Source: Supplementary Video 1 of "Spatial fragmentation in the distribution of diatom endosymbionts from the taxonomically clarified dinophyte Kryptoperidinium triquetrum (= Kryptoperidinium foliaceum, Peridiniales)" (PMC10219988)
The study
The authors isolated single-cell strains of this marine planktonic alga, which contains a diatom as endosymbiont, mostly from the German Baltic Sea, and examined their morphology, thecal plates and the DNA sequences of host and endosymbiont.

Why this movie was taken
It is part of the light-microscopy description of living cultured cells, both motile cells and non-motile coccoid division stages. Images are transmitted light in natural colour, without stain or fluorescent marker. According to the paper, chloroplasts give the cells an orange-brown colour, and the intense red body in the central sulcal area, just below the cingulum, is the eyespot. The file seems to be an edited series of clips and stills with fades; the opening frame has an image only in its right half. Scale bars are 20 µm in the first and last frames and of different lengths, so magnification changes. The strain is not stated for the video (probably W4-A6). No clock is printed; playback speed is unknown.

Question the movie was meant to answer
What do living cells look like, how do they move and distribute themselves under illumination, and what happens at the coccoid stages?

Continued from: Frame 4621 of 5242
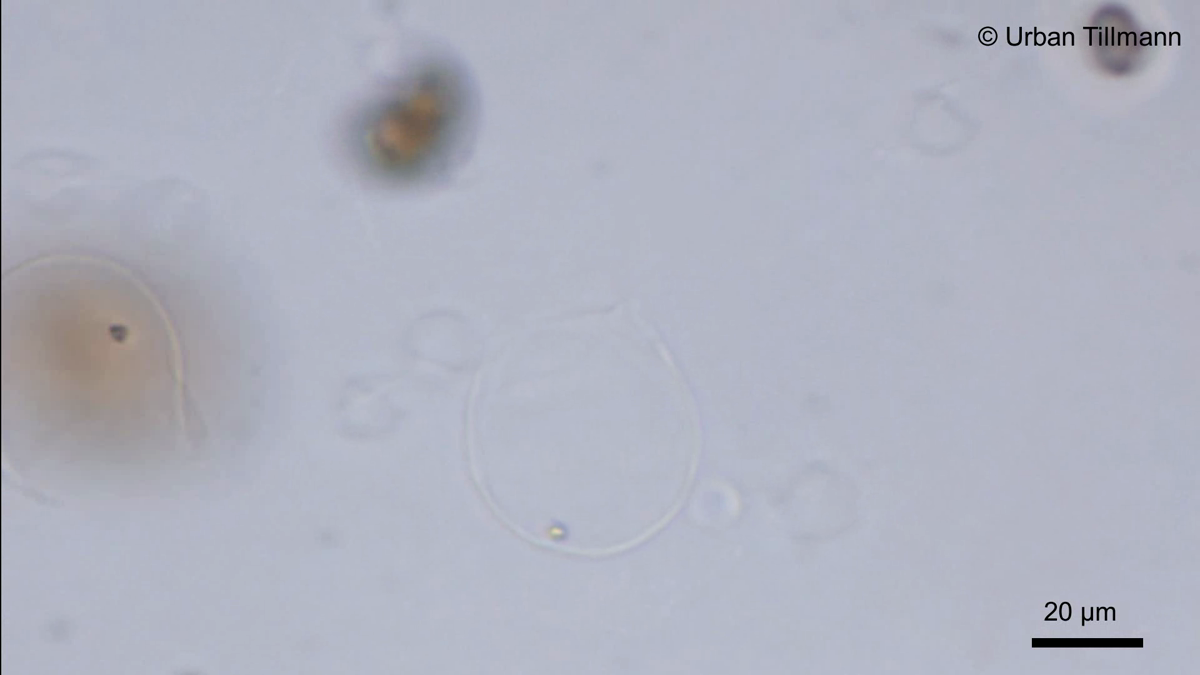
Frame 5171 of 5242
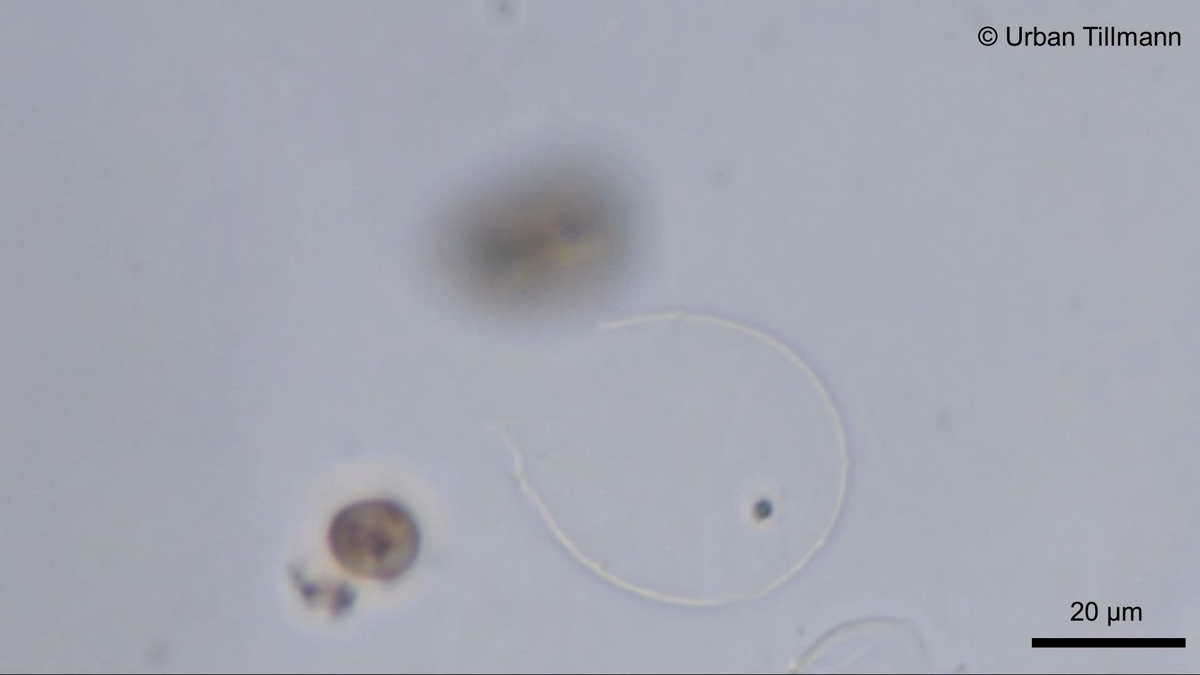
Another multiply cleaved coccoid cell hatches in a new clip, and here the wall visibly bulges before it opens. The closed cell measures about 40 by 37 µm. A clear crescent first widens slowly on one side; then the wall there stands about 3 µm further out from one moment to the next, a sudden give or a skipped interval. It creeps outward on that side until the long axis reaches about 46 µm, while the short axis hardly changes. This partly reverses my doubt about swelling: water uptake, perhaps by a hydrating matrix inside the wall, may build pressure, but the wall yields mainly where it is weak and pushing daughters could do the same.

The first daughter squeezes out where the clear crescent began, several follow as a touching chain, and the last leaves alone through a mouth about 20 µm wide, probably by swimming. A faint line behind it may be its sulcal flagellum.

At least seven daughters seem visible together, fitting eight. The last is only about 25 by 15 µm. The mother was no larger than the four-daughter ones, further evidence against size alone setting division number.

A dark granule stays behind, as in earlier walls, suggesting a discarded residual body.

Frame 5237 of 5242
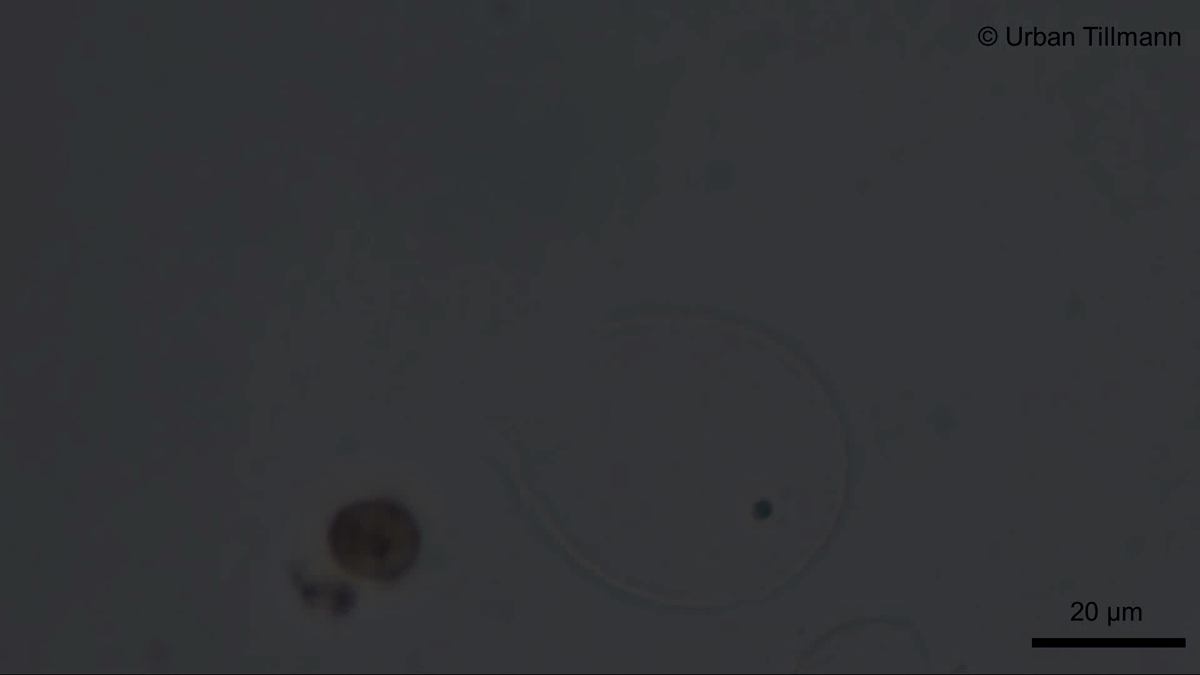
The final hatching is over: the coccoid wall stays behind as an inert shell while the last daughter leaves. After hovering blurred beside the mouth, it turns and moves quickly out of view, a start that shows it is now swimming by itself. The wall then keeps its shape, about 43 by 38 µm, with its roughly 20 µm mouth open, so it neither reseals nor dissolves in this interval. It has not clearly shrunk back to its closed size of 40 by 37 µm, so the bulging may have stretched it partly irreversibly, although the opening makes comparison uncertain.

The 2–3 µm granule inside does not drift and is probably stuck to the wall or to leftover matrix. The immobile, rounded 12 µm brown body outside is much smaller than the measured daughters; it could be a tiny coccoid cell or a degenerating one.

The final dimming is an editing fade. The daughters' later growth, and whether they return to the coccoid stage, are not shown.

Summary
*Kryptoperidinium triquetrum* lives as a host–diatom partnership that appears here as flagellated swimmers and as immobile, walled coccoid stages. Times are frame numbers; clips are edited and playback speed is unknown. Flattened, plastid-packed motile cells with a sulcal eyespot crowd, swim and turn (frames 1–991); a trailing sulcal flagellum is resolved by about 991–1266. Large and small motile cells, perhaps tenfold different in volume, share this layout (1442); their printed bar probably reads about twofold too long, so the large ones are likely of ordinary size, under 40 µm. A stationary-phase cell holds reddish globules (1739), and globule-bearing coccoid cells clump without visible division (2047). Other coccoid cells are cleaved inside intact walls (2421–2674). They release two daughters (2674–3400), four (3400–3972), or eight by the movie's count (4060–4621); a last cell releases at least seven (about 4621–5185). Daughters leave through a local opening, already carrying cingulum, eyespot and plastids, and swim off. Open walls remain (3972, 5237). Cleavage itself, the motile-to-coccoid transformation and the endosymbiont's nuclear division were not watched.

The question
The movie answers partly. Appearance is clear: orange-brown plastids, red sulcal eyespot, cingular notches and flattened bodies (frames 1, 991–1442). Movement is fairly clear: cells swim, reverse and turn in three dimensions, one of them over at least 500 µm within a region under 200 µm wide (622–784), though no flagellar beat can be read. Distribution under illumination is barely answered. Cells are very unevenly spread (243), but light direction is not shown and no migration was followed, so phototaxis cannot be separated from settling or gravity-directed swimming. Coccoid stages are answered best: some are globule-rich and apparently undivided (2047), while others contain cleaved protoplasts (2674) and hatch two, four or apparently eight motile daughters (2674–5185).

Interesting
1. Division number varies within the strain. Mother size alone does not seem to set it: one eight-daughter and one four-daughter mother left equally wide walls, about 42 µm, and a 40 by 37 µm cell released at least seven. Variation is well supported; what controls it is unknown. Follow individually measured coccoid cells, counting daughters under different light and nutrients.

2. Hatching may combine internal pressure with local wall weakening. One wall bulged almost only on its exit side, its long axis growing from about 40 to 46 µm before opening (4700–4890), yet another showed no clear expansion (3972). Local opening is near certain; whether water uptake or pushing daughters supplies the pressure is a guess. Vary external osmolarity, stain wall polysaccharides and inhibit wall-degrading enzymes.

3. Several empty walls retain a single small granule (2674, 5237), though none is obvious at 3972. It could be discarded waste, old eyespot material or degraded endosymbiont. Its presence is clear, its identity unknown. Track it from before cleavage, then use DNA and lipid stains, autofluorescence and electron microscopy.

